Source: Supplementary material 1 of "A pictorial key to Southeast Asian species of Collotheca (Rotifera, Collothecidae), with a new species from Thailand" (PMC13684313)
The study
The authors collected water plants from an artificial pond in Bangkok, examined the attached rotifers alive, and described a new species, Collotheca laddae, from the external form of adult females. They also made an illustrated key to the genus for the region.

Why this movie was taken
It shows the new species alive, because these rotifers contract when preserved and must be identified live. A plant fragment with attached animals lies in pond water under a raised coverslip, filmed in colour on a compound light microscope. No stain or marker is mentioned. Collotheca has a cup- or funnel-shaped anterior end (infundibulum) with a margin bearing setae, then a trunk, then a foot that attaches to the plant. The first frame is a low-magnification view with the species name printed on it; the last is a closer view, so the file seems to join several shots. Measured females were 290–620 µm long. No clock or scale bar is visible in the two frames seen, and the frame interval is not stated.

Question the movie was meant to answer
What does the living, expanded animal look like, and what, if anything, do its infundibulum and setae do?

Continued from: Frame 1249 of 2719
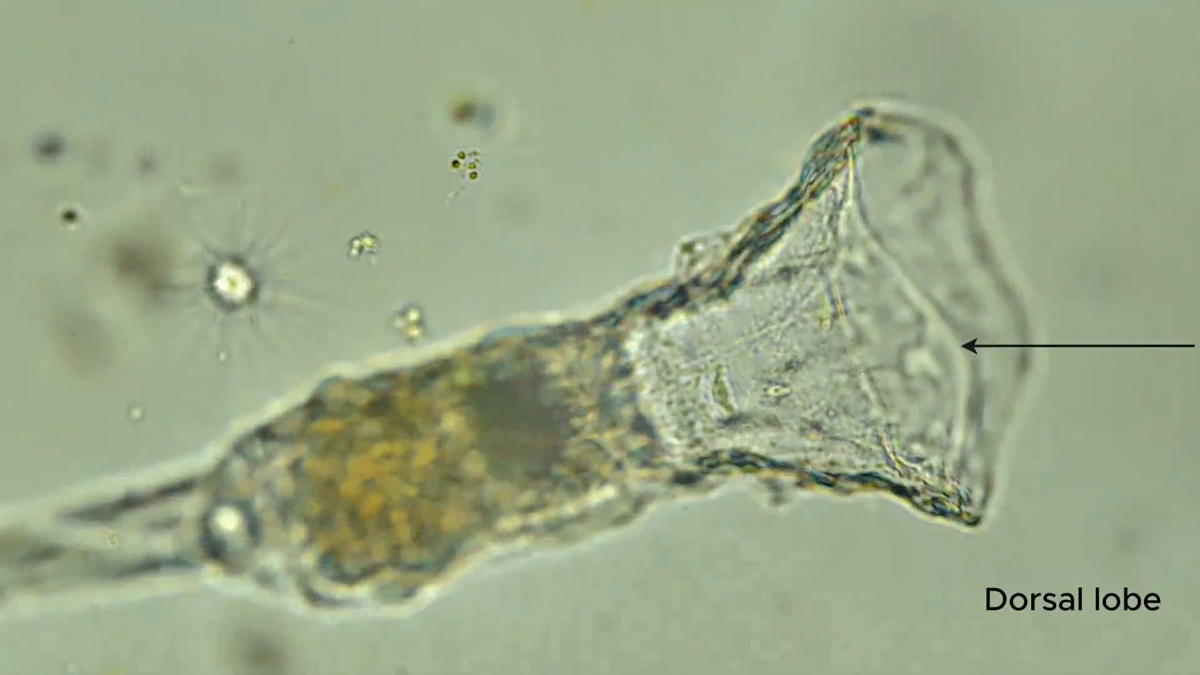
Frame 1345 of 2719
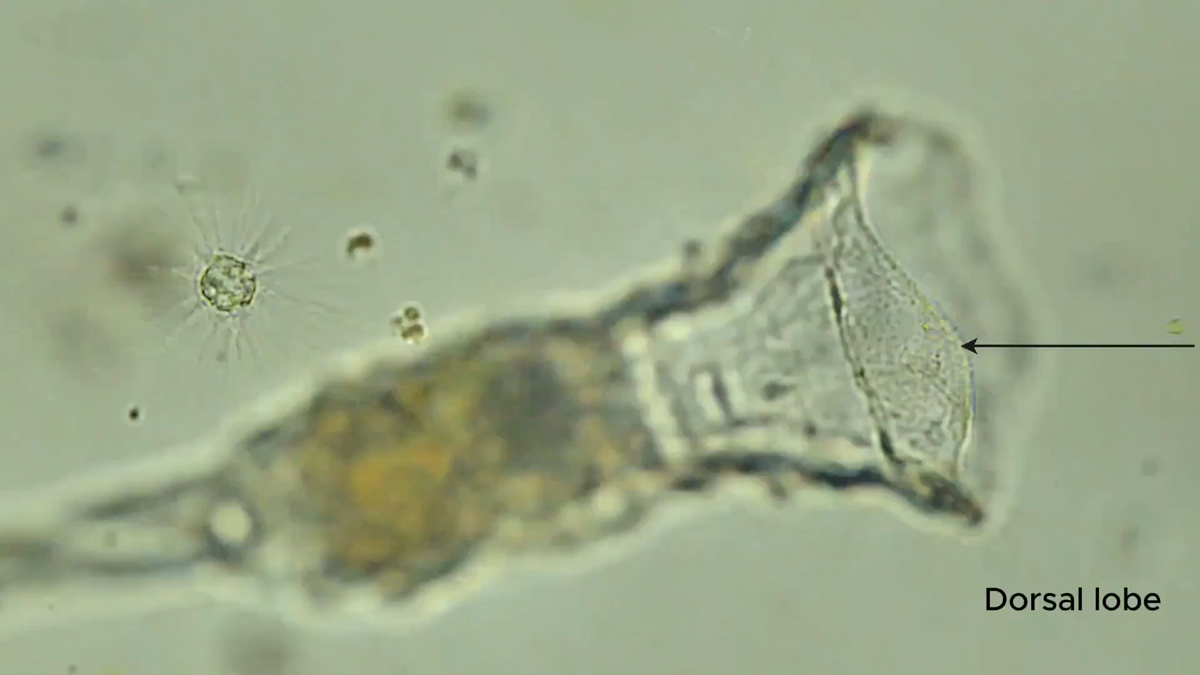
The rotifer still holds its trap open and motionless, and deeper focus now brings the dorsal lobe's wall into view as a thin, finely dotted sheet. Faint lines fan across it toward its gently angled free edge, while the ventral rim beyond fades. Behind that edge, a separate strand spans the funnel almost from one side corner to the other and grows steadily more distinct. It could be a ring-muscle strand that narrows the mouth, known in related collothecids, or a crease where the lobe bends; without a contraction, neither can be confirmed. Some crossing lines may therefore be muscle after all, not just the lobe's edge.

The edge looks slightly beaded, perhaps at setal bases, but no setae or strokes are resolved. The two small bodies in the funnel stay put, so they are probably stuck to or part of its wall rather than prey being swallowed. The dark foregut body also stays in place. The spiny sphere's granular interior and fine radiating arms further favour a heliozoan, uncaptured beside the trunk.

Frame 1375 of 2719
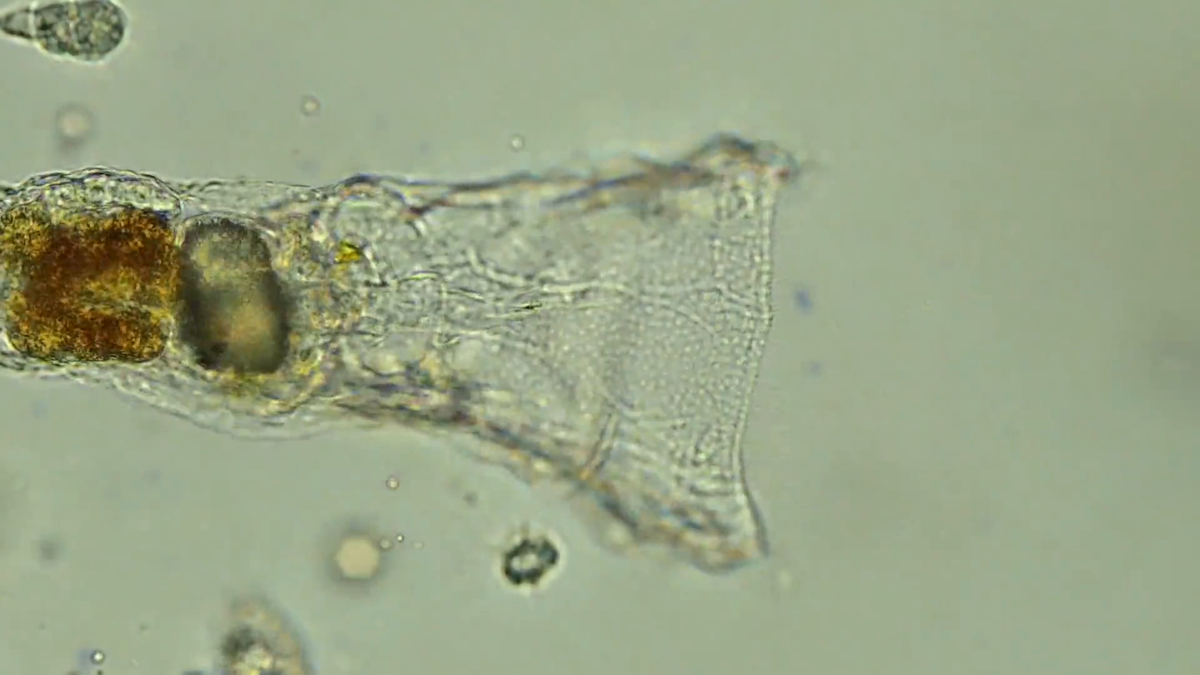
The movie dissolves to a closer shot, so the apparent turn and straighter rim are not the trap closing. The rotifer shown, perhaps the same one, keeps its funnel open and still, and its gut can now be read more clearly. A clear boundary separates the reddish-brown mass from the dark, notched body ahead of it. The brown mass is probably the stomach, its granules lying in food or in digestive cells, and the dark body probably fills the proventriculus. Separate chambers would explain why the dark body could shift without entering the brown mass. The notch suggests two food items or a squeezed wall, but its outline holds steady as the shot appears.

Wavy, partly branching strands run from the foregut into the funnel and probably include muscle fibres. Fine dots near the rim form a dense, fairly regular pattern, favouring a built-in texture of the integument over debris. A small yellow-green body ahead of the dark mass may be swallowed alga, but its entry was not seen. No setae or strokes are resolved.

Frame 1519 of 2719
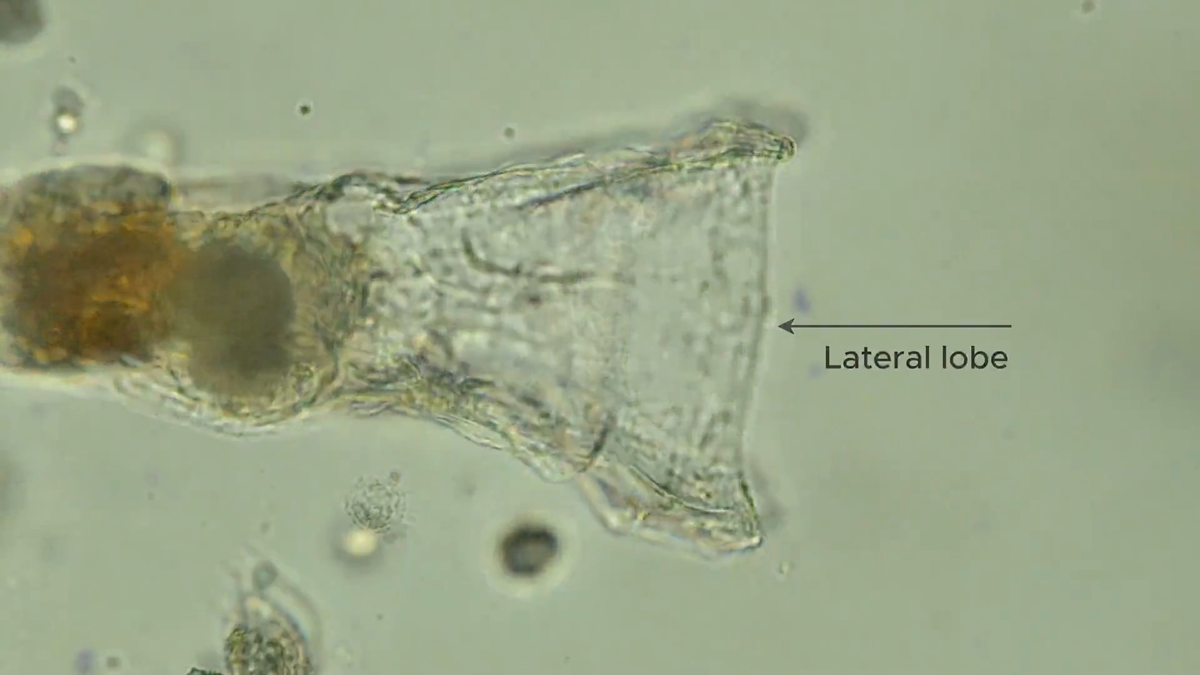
The rotifer holds its funnel open and makes no visible movement, catching nothing, while the focus passes through its body. The authors' label marks a lateral lobe, so the animal is now seen from the side: this lobe is a low, nearly straight, slightly angled stretch of rim. The two projecting corners are then probably the taller dorsal and ventral lobes seen edge-on. That would explain the straighter rim, and suggests that closing the mouth depends mostly on those two lobes folding together, though no closure tests it.

A crease running across the funnel from one wall persists through several depths, so it is a real structure, either a hinge-like fold or a muscle strand. Beads lie just behind the rim, possibly local thickenings or setal bases; no setae are resolved.

The dark foregut body loses its notch as the focus moves, so my suggestion of two food items or a squeezed wall is weakened. A wrinkled, fibrous layer beside it, on the funnel side, may be the folded, muscular wall of the proventriculus.

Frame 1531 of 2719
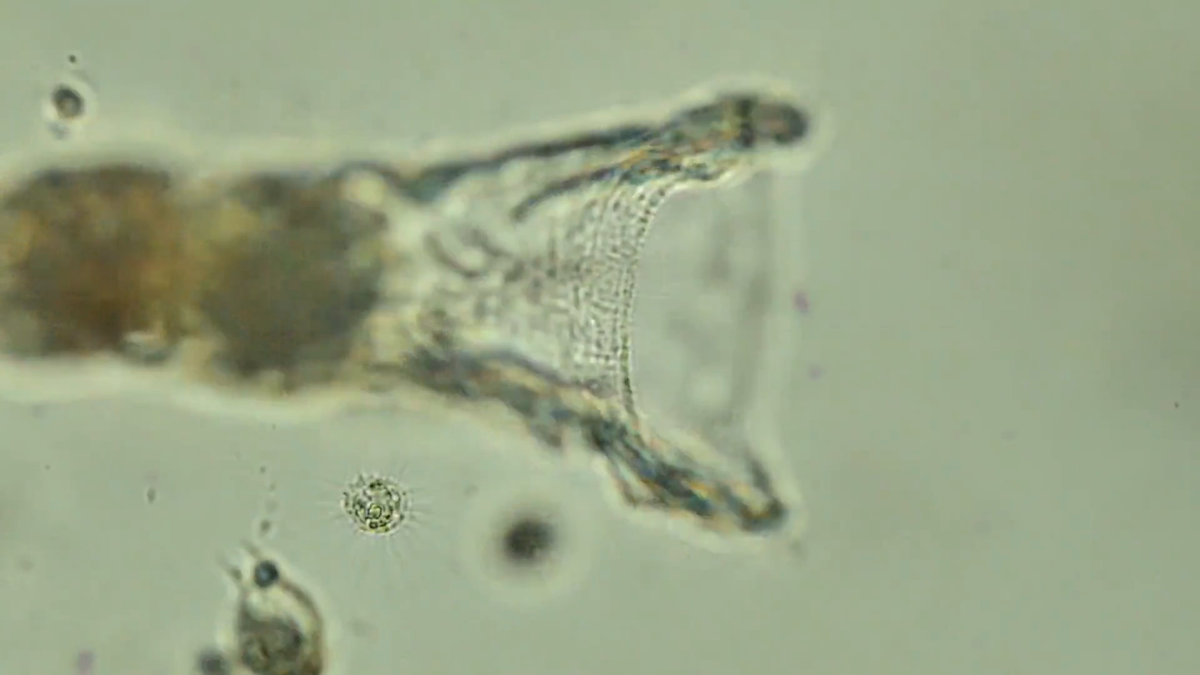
The rotifer keeps its funnel open and still; a dissolve to another focal depth, not movement, makes a second stretch of rim appear. This edge curves deeply inward between the two tall corner lobes, while the nearly straight lateral lobe blurs but stays visible beyond it. It is probably the margin on the opposite side of the funnel, though an inner ridge is possible. If it is the margin, the mouth is scalloped, with two projecting lobes separated by lower sides; a tilted body would exaggerate how far back this side sits.

Behind the curved edge, fine dots line up in rows parallel to it, crossed by faint lengthwise lines. Such order strengthens the case for built-in structure over debris. The rows may be integument texture, bases of setae or cilia, or crossing fine fibres; none can be confirmed, and no setae or strokes are resolved.

The dark foregut region looks broader, but blurred wall around it could explain that, so it is not evidence of fresh gut movement.

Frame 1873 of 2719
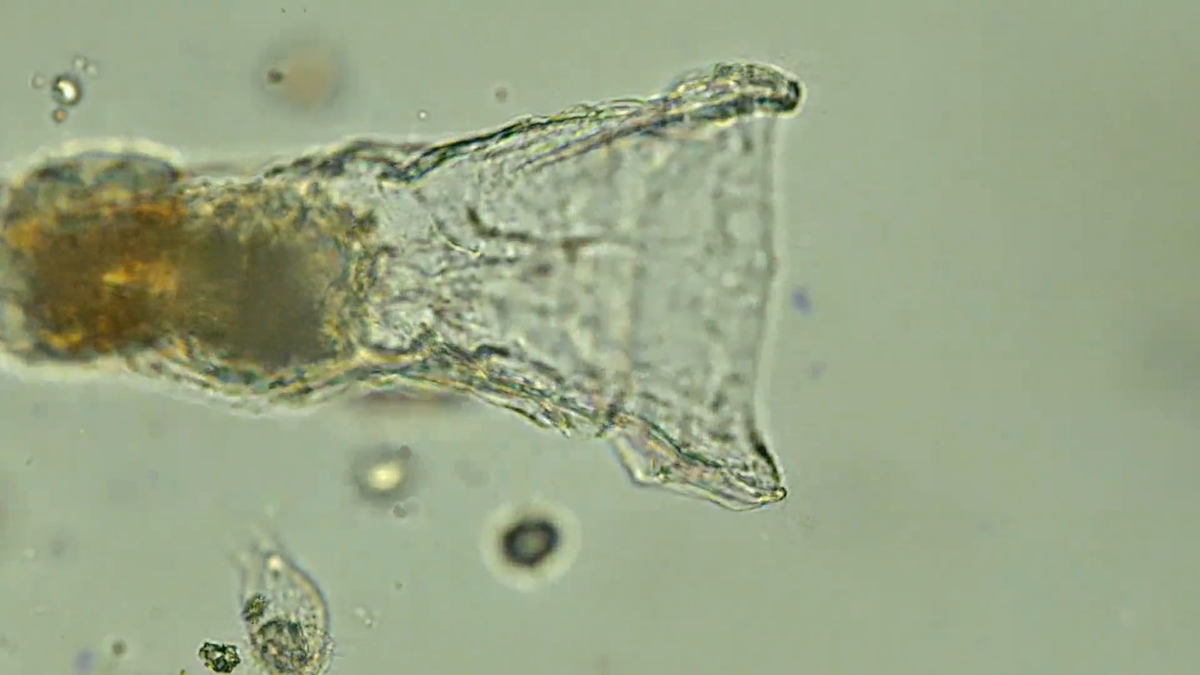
The foregut keeps working on its contents while the funnel stays open and catches nothing. As focus reaches the middle of the body, the dark item resolves as a smooth-edged body with a paler centre, and while its surroundings stay similarly sharp it changes from a slanted oval to a broader, squarer block. It was therefore turned over or squeezed, probably by muscles of the proventriculus or body wall, which supports mixing without showing passage into the stomach. Its later blurring and apparent shift come with refocusing.

Granular, yellowish material surrounds the item inside a rounded compartment, so my earlier idea that the dark body itself fills the proventriculus was wrong. Its dark edge and light centre suggest a strongly refracting food item. Behind it, the brown mass divides into two lumps, possibly stomach lobes. Branching strands fan forward from the compartment, probably muscle or supporting fibres.

Dotted rows also line the straight lateral rim, so this patterning is not confined to the curved margin. No setal stroke is resolved.

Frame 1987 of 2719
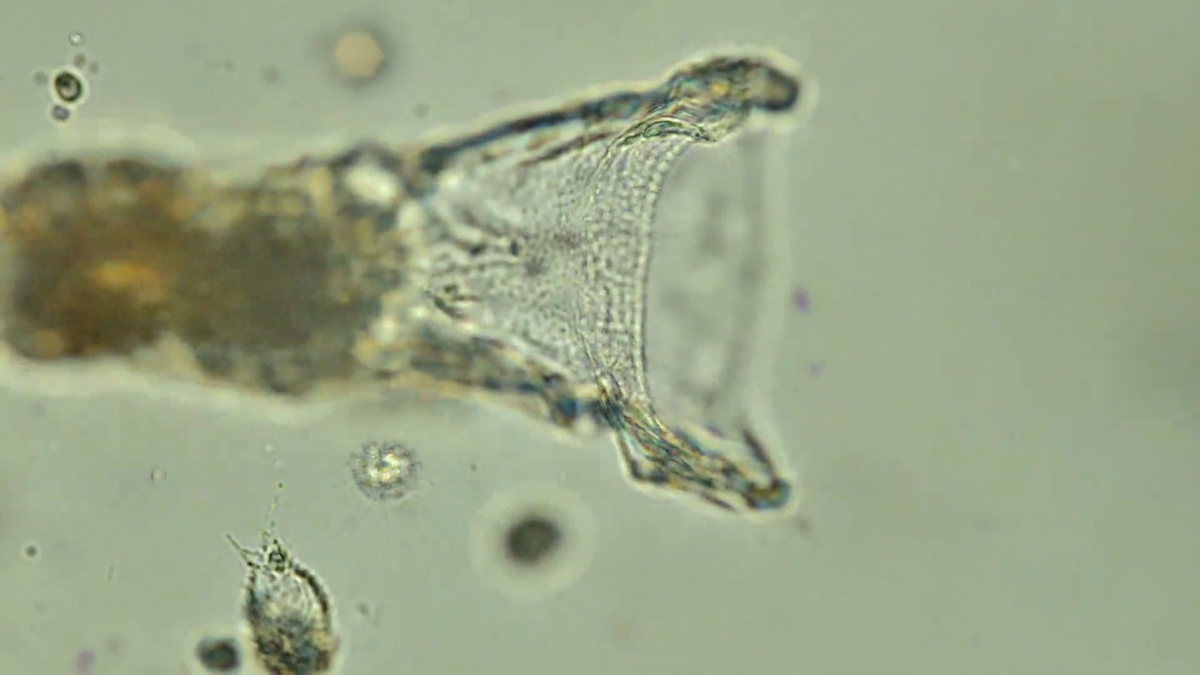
The rotifer keeps its trap open and still. Only the focus moves, travelling through the funnel from the straight lateral lobe to the opposite wall, then holding there. The deeply curved edge sharpens and joins both corner lobes. The finely dotted wall stops at this edge, and only the blurred far wall shows beyond it. This makes a free margin more likely than the inner ridge I allowed earlier, so the mouth is probably scalloped, with lower sides between its projecting lobes.

Dots line up most strictly just inside the margin and become less regular toward the gut, crossed by fine lengthwise lines. This may be a crossing lattice of fibres or integument texture that stiffens a very thin wall while letting it fold.

Short, branched strands at the funnel's base persist through several depths; they are probably muscle or supporting fibres around the gut entrance. Pale, rounded bodies beside them may be droplets or cells. The foregut is too blurred to show any mixing, nothing is captured, and no setal stroke is resolved.

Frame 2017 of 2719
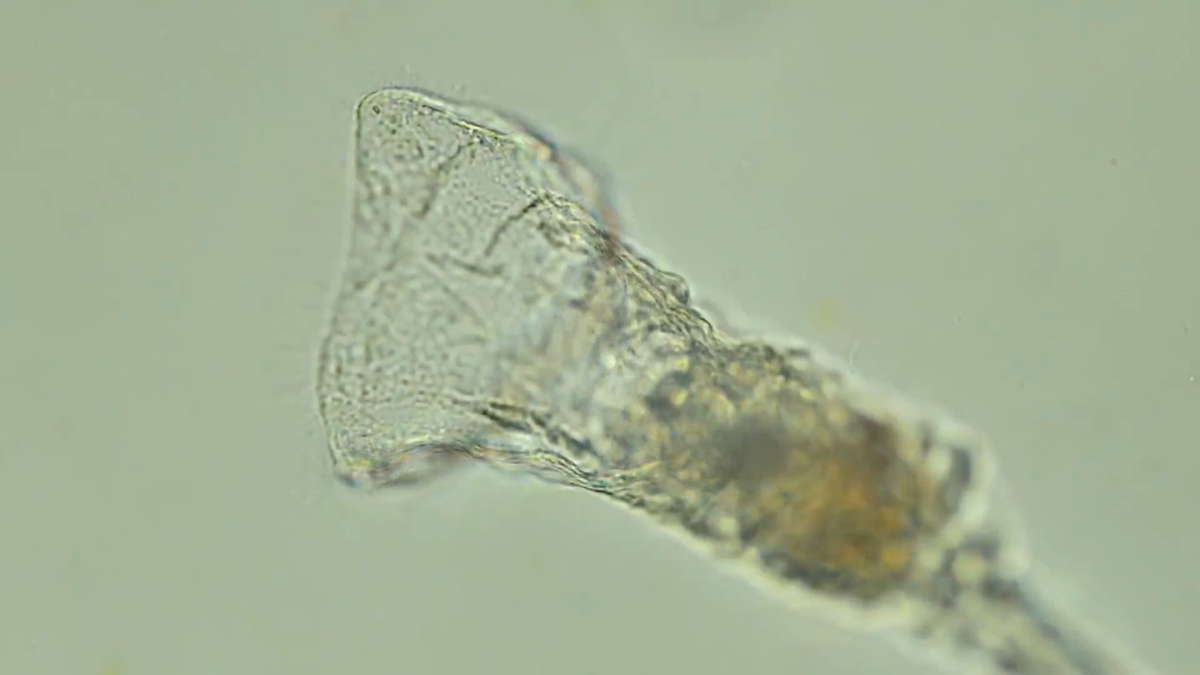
The rotifer shown after another dissolve, perhaps a different individual, also holds its trap open; the apparent swing of the body is only the cut. It neither contracts nor catches anything as the shot appears, though this is too brief to test its behaviour.

Faint, fine setae project outward from the bulging part of the rim, supporting a fringe borne on the lobes, but no stroke can be followed. The funnel wall carries the same dotted texture, densest near the margin, so the pattern recurs across views and is probably built in. Kinked, partly branching strands cross the wall between funnel base and rim; they may be slack muscle fibres or folds.

The orange-brown stomach contents now lie close to the foot, with only a diffuse grey patch ahead among yellowish granules. The sharply bounded dark item seen earlier is not evident, but focus or a change of animal could explain that, so it is not evidence of digestion. Clear, rounded bodies cluster where trunk meets foot, perhaps glands or vesicles.

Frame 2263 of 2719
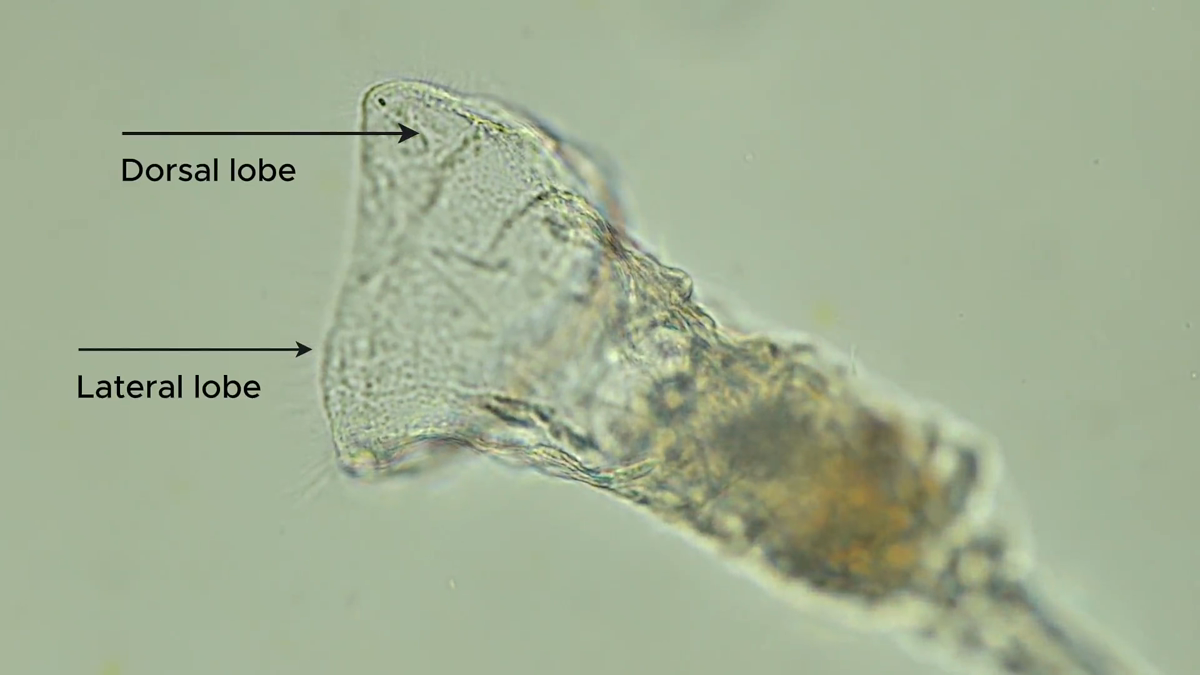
The rotifer keeps its trap open and catches nothing, while a pass of focus into the trunk and back shows that its foregut still holds food. At mid-body, a dark, rounded item with a paler centre becomes sharp in a granular compartment just ahead of the orange-brown stomach, matching what was seen in the earlier side view. My last note's missing item was therefore a focus effect, and this is probably the same individual. The item looks rounder partway through but keeps its place, and refocusing could account for that, so this is not clear evidence of mixing.

The authors' labels put the dorsal lobe at the taller corner and make the gently bulging rim the lateral lobe; the opposite corner is unlabelled. Faint setae project from the lateral rim, and a clearer fan from that corner keeps nearly the same position in image after image late in the interval, so these hairs look stiff. Specks passing the dorsal lobe move off ahead of the mouth. A small rounded knob on the dorsal side of the funnel's base persists after refocusing and may be the dorsal antenna, a sensory organ in rotifers, though folded integument could look similar.

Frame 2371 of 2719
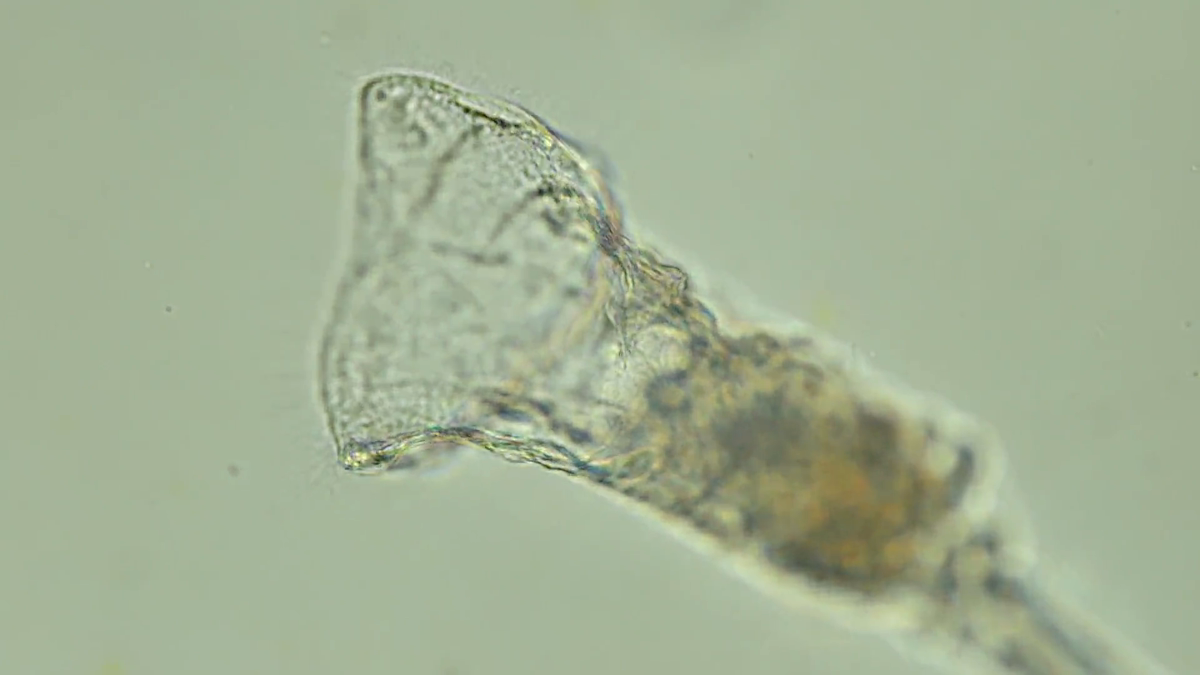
The rotifer keeps its trap open while water moves around it and setae shift along its lateral rim. The lateral hairs change spacing and position between images although the wall behind them holds still, whereas the fan at the corner opposite the dorsal lobe stays much steadier. The rim may therefore carry both moving hairs and stiffer ones, though no single stroke can be followed.

Two specks ahead of the mouth travel steadily away, about a quarter of the mouth's width in 60 frames. Others come up beside the corner and curve round to leave ahead, while a speck far behind the animal barely drifts. A uniform flow under the coverslip would not bend and speed up near the mouth, so the animal probably drives this current, most likely with its setae. No speck is carried into the funnel, and nothing is captured.

A late change of focus softens the lateral wall. The fine dots fade from much of the funnel while the kinked strands on its dorsal side stay in place, so the dots seem to lie in the near wall and the strands are thicker or deeper, as muscle fibres or folds would be. The dark foregut patch keeps its place, with no visible mixing.

